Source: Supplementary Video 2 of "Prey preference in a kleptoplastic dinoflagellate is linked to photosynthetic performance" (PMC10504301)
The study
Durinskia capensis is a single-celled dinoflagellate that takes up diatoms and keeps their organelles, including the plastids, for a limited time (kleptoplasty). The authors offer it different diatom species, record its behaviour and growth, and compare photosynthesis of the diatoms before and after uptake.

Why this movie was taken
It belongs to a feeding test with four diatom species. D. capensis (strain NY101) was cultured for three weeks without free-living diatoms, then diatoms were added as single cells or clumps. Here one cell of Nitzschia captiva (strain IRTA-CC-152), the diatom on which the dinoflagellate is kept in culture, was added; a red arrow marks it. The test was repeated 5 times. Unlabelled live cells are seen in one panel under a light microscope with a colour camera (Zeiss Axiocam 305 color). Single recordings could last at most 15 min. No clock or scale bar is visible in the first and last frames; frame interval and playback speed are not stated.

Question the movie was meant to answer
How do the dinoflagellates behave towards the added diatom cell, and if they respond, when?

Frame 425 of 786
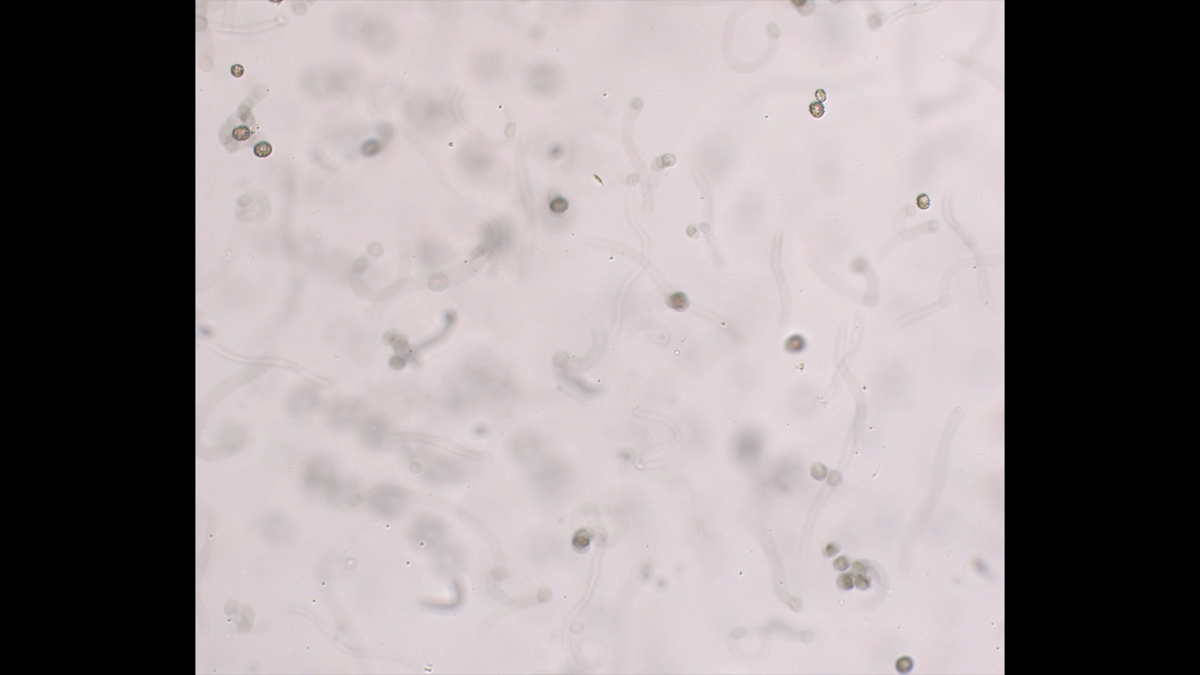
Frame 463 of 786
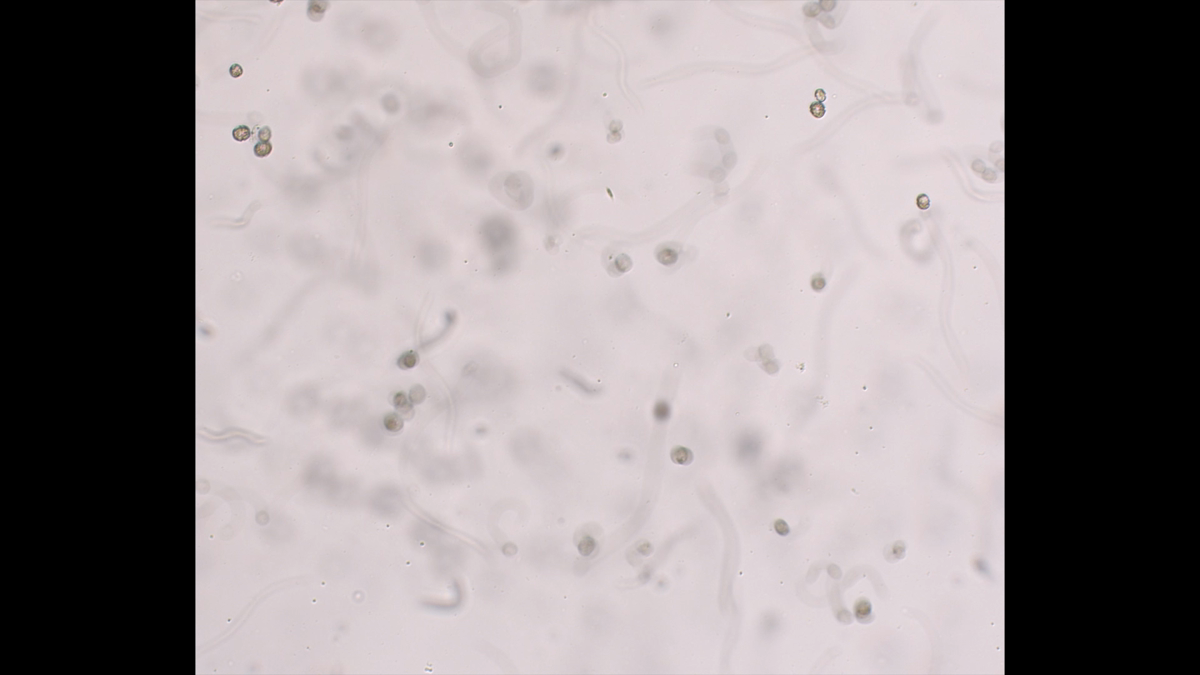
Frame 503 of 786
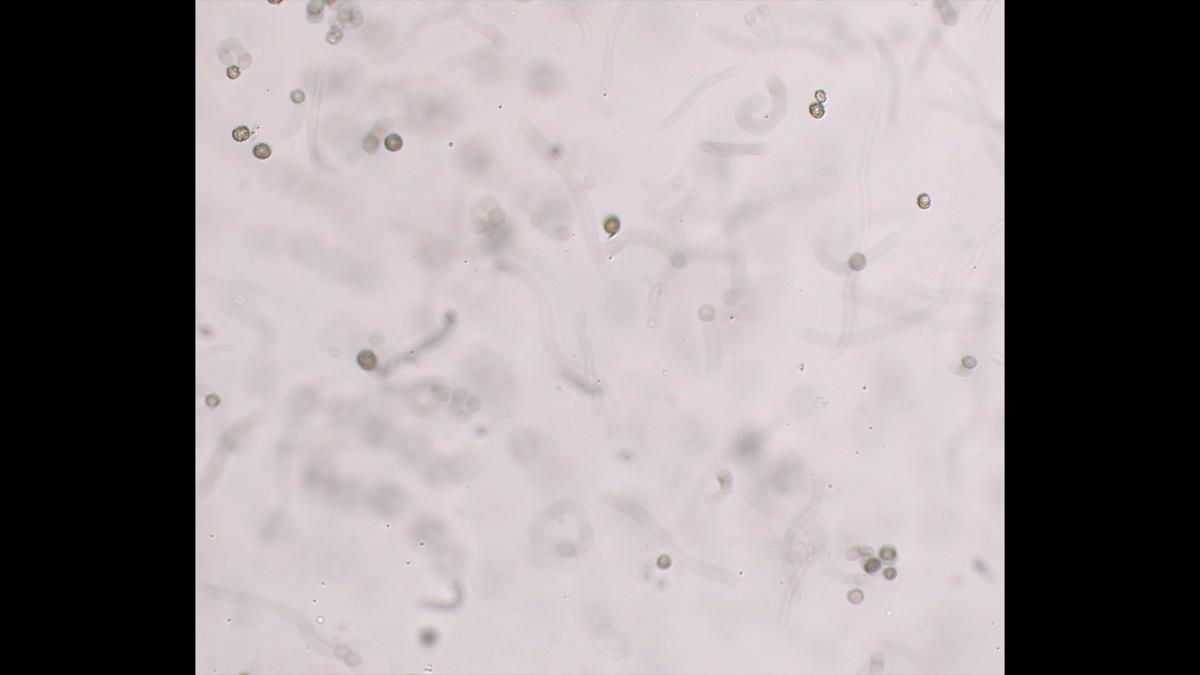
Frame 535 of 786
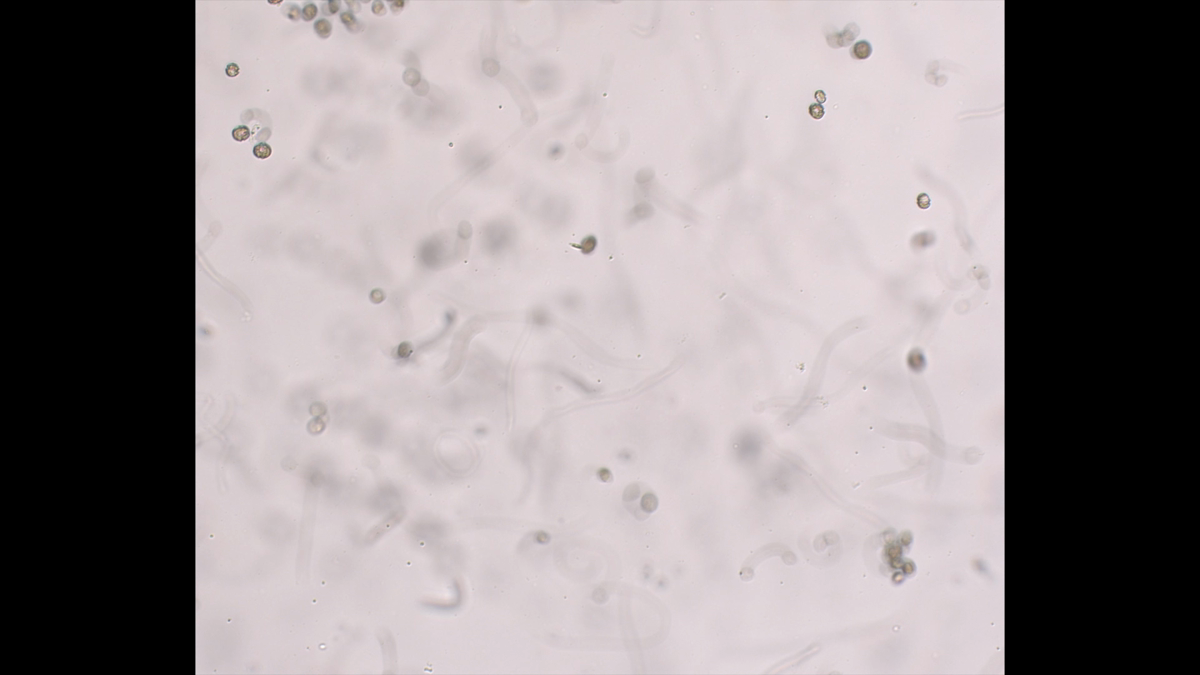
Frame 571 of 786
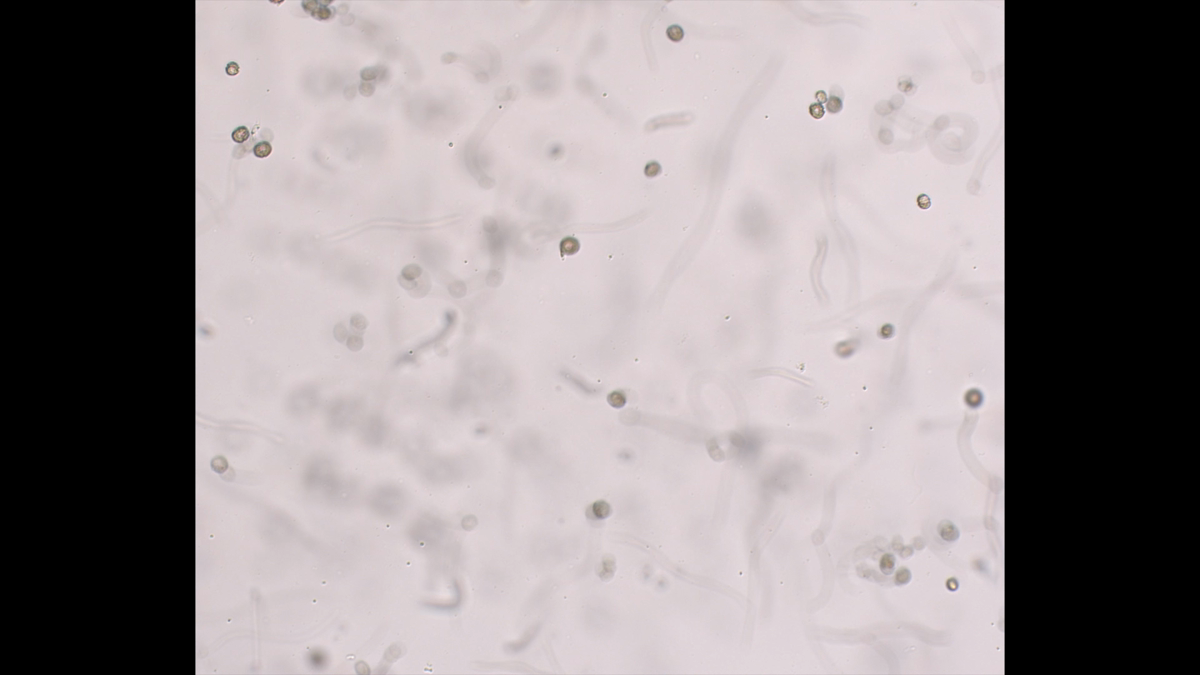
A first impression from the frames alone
Touch-and-leave contacts and loitering come before the one contact that holds. In the frames, swimmers touch the diatom and leave (about frames 175 and 361-421). Cells then loiter around it more than elsewhere, and at about 491-493 one comes to one end of it and stays. Contact alone is therefore not sufficient for capture. Inference: earlier contacts may make the diatom leak a cue, capture may depend on which part of the predator or diatom meets, or only some predators may be ready to feed. One chance collision after a random cluster is still possible.

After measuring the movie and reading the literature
Diatom bumped twice before one predator latches on
In one movie, swimming dinoflagellates bumped a diatom twice without keeping it before a third meeting held; slow-moving predators were unusually often nearby just before, but that may be a chance cluster and was not clearly set off by the bumps.

What cannot be tested comes first: there is one hold in one movie, so neither a holding rate per contact nor any effect of earlier touches on that rate can be measured, and no dead-diatom control exists.

Durinskia capensis attaches to a diatom and sucks out its contents (PMC6642167). Here one Nitzschia captiva was followed. Of three clear contacts, two were released and one held. At frames 173-179 and 419-425 the diatom suddenly turns by 45-72° between images, against a usual 3°, as cells move on. At 487-493 a cell arrives slowly, meets one end and stays. Two other apparent touches (37 and 361) move nothing. Contact was therefore not sufficient here; that is seen.

Gathering is weaker. Within about four body widths, a lingering predator was present in 3 of 50 and 9 of 71 images early on, then in 11 of 11 (391-423) and 21 of 22 (423-490), where points carried along the same path elsewhere averaged 0.38 (p 0.02). Cell counts agree (2.91 vs 1.31, p 0.036), the whole field did not fill up, and the same places earlier held fewer cells. Against this: counting any cell once per image gives p 0.08; occupancy at closer and wider distances shows nothing significant; and many random points have an equally crowded spell at some time (12-53% by count, 24-100% by occupancy). The early neighbourhood was also unusually empty, which exaggerates the contrast.

The proposed cause, earlier touches releasing a cue, fits poorly. After the first knock the surroundings stayed sparse for more than 200 frames. The rise begins at about 391, before the second knock, though it is significant only after it. What remains is a response to the diatom at a short distance or a chance cluster; I lean slightly to chance.

Around the never-attacked N. inconspicua (Video 3) the mean count matches random points (2.23 vs 2.18), but lingering cells are slightly more frequent than chance (0.39 vs 0.34, p 0.07), so this is not a clean negative. In Video 4 cells visit a clump and leave.

The authors already infer recognition before feeding, probably chemical, and report attack-and-leave for other diatoms. Attraction and encircling are known in other dinoflagellates. What is left as new is small: two released bumps on the preferred diatom, and a tentative count of lingering predators. The five raw repeats, tracked cell by cell with bead controls, would decide.

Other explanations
1. Earlier touch makes the diatom leak a cue (first reader). Against: after the 175 knock, a lingering cell was near in only 9/71 images (179-390); the rise (11/11 images) begins at 391, before the 419-421 knock, although the rise itself is not significant until 423. For: the significant stretch follows the second knock. About 0.1.

2. Chance cluster then collision. For: high scan rates; clusters without an added diatom elsewhere in the field (supplied frames); Video 3 reaches crowded windows at chance rate, about 4-5% of windows. Against: p 0.02-0.04 at 70 px in the pre-capture window, place control. About 0.5.

3. Predator readiness, or which part meets, decides the hold. The holder came slowly and met one end; the toucher at 175 was passing. n = 1 hold, ventral side not resolved. Cannot tell.

4. The diatom glided into a place where cells already gathered. Against: place control 0.36-1.39 vs 2.61. About 0.05.

5. Artefact of blending or static objects. My a check filter favoured the diatom; redone equally and without double counting: weaker, not gone for lingering cells.

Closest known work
PMC10504301 (source, passages opened): nearest. Same movie; recognition before feeding, probable chemical cue, attack-then-leave for other diatoms. Left as new: two released bumps on the preferred diatom and a tentative count of lingering predators before the hold.

PMC6642167 (passages opened): same predator and strain IRTA-CC-152 (as N. cf. agnita); attack at the marginal part, ventral attachment, two cells on one diatom. Does not describe failed touches or residence in the passages read.

PMC5029500 (review, passages opened): Oxyrrhis marina searches on dissolved attractants, turns more with food, and contact may come before or after encircling. Different species.

PMC11283757 (passages opened): three dinoflagellates gather near a DMSP source, O. marina on circular tracks. Artificial source.

PMC10384473 and PMC8921327 (mucus traps): search hits, not opened.

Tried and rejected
- Count including the diatom itself: discarded. 
- Static-object filter unequal between diatom and controls: redone. 
- Presence or absence per image: any-cell excess falls to p 0.08; lingering cells stay at p 0.02 for 70 px only. 
- 45 px and 100 px occupancy: not significant; counts at 100 px gave p <0.004 to 0.064. 
- Frame 361 as a touch: no knock. 
- Video 3 jumps as contacts: confounded by arrow frames, gliding and 8-fold subsampling. 
- Real time: playback speed unstated. 
- Checks failed for memory.

